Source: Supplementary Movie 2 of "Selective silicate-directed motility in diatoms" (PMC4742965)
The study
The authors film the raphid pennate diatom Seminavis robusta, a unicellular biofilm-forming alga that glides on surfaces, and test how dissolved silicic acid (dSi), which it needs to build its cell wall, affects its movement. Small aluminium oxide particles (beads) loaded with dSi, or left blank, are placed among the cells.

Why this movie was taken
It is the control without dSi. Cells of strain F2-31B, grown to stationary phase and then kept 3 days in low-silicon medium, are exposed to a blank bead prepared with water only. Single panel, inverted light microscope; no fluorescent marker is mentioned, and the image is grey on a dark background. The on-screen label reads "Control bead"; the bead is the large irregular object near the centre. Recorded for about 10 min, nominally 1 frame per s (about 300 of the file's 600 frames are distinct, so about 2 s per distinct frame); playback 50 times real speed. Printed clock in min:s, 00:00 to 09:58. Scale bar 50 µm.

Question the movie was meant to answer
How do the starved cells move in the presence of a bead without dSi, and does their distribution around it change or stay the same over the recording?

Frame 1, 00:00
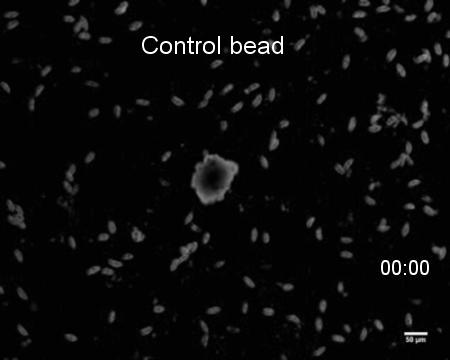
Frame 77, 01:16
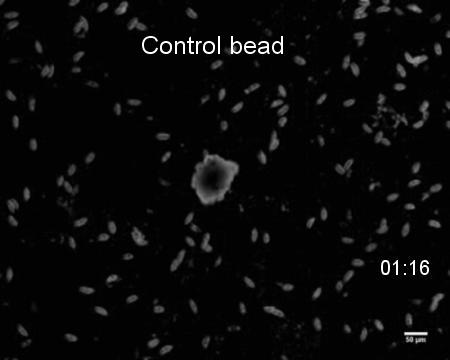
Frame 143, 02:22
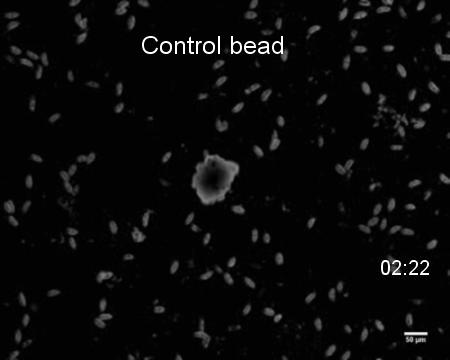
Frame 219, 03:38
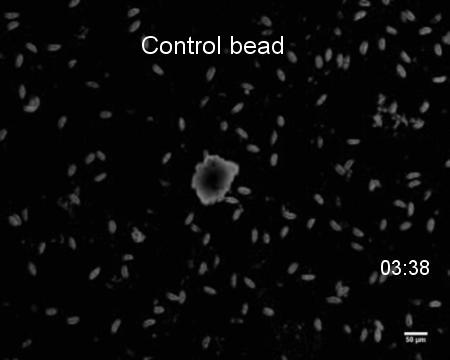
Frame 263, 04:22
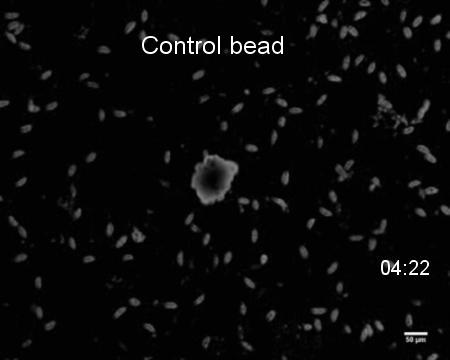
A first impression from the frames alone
Motile fraction rises during recording without dSi, while gliding speed of movers stays about the same. Seen: earlier counts in the notes give about a third of cells shifting within 10 s at the start, close to half by 02:22 and nearly two thirds at the end, while the movers' own speed (often 2-5 µm/s) hardly changes. This looks like more cells switching on rather than each raphe motor running faster. The background does not predict a rise with a blank bead, and the notes report a similar rise in the dSi recording, so part of any motility increase there may not depend on dSi. Recovery from handling, response to the microscope light, temperature, or mutual activation by contacts are guesses.

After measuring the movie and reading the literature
Resting diatoms start gliding without added silicon
In one ten-minute control film of one strain, the share of gliding diatoms about doubles although no silicon was added, because still cells begin moving while those already gliding keep about the same speed; the one control film of another strain shows the opposite trend.

The tests that would give a cause (a replicate control, no bead, long settling, different light levels) are not available, and the only other control film goes the other way. What follows describes one film of strain F2-31B.

Starved Seminavis robusta cells glide in runs broken by pauses. At the start many lie still, at the end far fewer. Cells shifting more than 8 um in 10 s go from 24% to about 50-56%, levelling off after five to six minutes, while movers keep a median near 2.7 um/s. Of 95 cells still at the start, 68 were seen to start and 27 were lost first. An overlay count without tracking agrees. Interior cells and all quadrants rise; sharpness, brightness and noise are steady. A few caption fragments were counted as still objects throughout; they cannot produce a rise.

The first reader's idea, more cells switching on rather than faster motors, holds. Stops stay near 1.7 per minute. Cells that have already moved restart from short pauses at 6-8 per minute throughout. Cells never seen moving start far more rarely, and their share of cell-time falls from 0.72 to 0.17. Their start rate is not strictly constant: 62 starts before 200 s and 74 after give 0.30 and 0.46 per minute. So most of the rise is a shift from long rest into an unchanged run-pause cycle, with some increase in exit rate. Contact with a mover raises the start rate 1.4-1.9 times but precedes only 40 of 185 starts.

That part of the dSi film's rise does not need dSi is possible but untested. That film also rises, 19% to about 60%, yet begins beside the bead, and exit from rest climbs from 0.23 to 1.67 per minute. The rise appears in 1 of 4 other bead films, the same strain's. In the P36 control cells quieten over about eleven minutes; P36 dSi and Navicula are flat. Strain, session and handling cannot be separated. About 85% of starved cells are motile in Fig 1b, so a start near a third suggests recovery from handling or a light change; this is inference.

The paper holds part of this: Supplementary Fig 3c plots control speed rising in the outer bin, undiscussed, while Fig 3a shows the inner bin only. Here the bin C mean rises 0.66 to 1.71 um/s with movers at 3.2-3.3. A similar delay is known in another diatom under strong light; later S. robusta control beads showed no trend. Its use is mainly a caution: mean speed in this assay mixes waking with gliding.

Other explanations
(1) Recovery from handling: fits the low start; time of bead placement unknown; not shown by Movies 4-6. 0.35. (2) Microscope light: field-wide onset over minutes fits, and Morelle 2024 saw a roughly 5-min delay, but in another species at very strong light; Movies 4-6 do not rise. 0.25. (3) Contacts waking cells: start rate is 1.4-1.9 times higher after a mover comes within 13 px in all three phases (0.59, 0.72, 0.63 against 0.31, 0.46, 0.41 per min), so contact may matter, but only 40 of 185 starts followed contact. 0.1 as main cause. (4) Blank bead chemistry: no outward wave; the ring >350 um is most active at all times (0.385 to 0.617). Against this dismissal: the ring <150 um changes most in relative terms (0.10 to 0.46), with only 6-8 cells. 0.1. (5) Temperature, session or other drift: not testable. 0.17. (6) Tracking or image artefact: rejected by overlay, interior and image tests. 0.03.

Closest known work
Nearest: PMC4742965 (source, opened): Supplementary Fig 3c shows the control rise as mean speed. Left as new: that in this film it is more movers, not faster ones, with start and stop rates. PMC10864569 (opened at passages): Craspedostauros britannicus largely still for the first 5 min of strong light, then moving; similar delay, different species and setting. PMC6460271 (opened at passages): S. robusta control beads over 1 h, no significant speed trend (P=0.598, 0.193), which speaks against a general effect. PMC6331598 (opened at passages): dSi versus pheromone choice; no control motility rise found. PMC10547550 (abstract only): runners on old trails move faster; speed is flat here. McLachlan 2009 (light-induced motility) is cited in PMC6460271 but was not found or read.

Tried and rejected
Frame duplication or blending; focus, intensity or noise drift; edge entry; faster motors; fewer stops; contact as main cause; outward wave from the control bead; generality, not seen in 3 of 4 other bead movies; strictly constant exit rate, which the pooled counts do not support. Two script failures on an argument error (checks in part, 26) were redone as a check. Movies 4-6 were measured only by overlay, as 5-10 s steps are too long for linking. The 13 tracks spanning nearly the whole film are a biased sample of late starters (0.06 to 0.48 moving) and were not used.

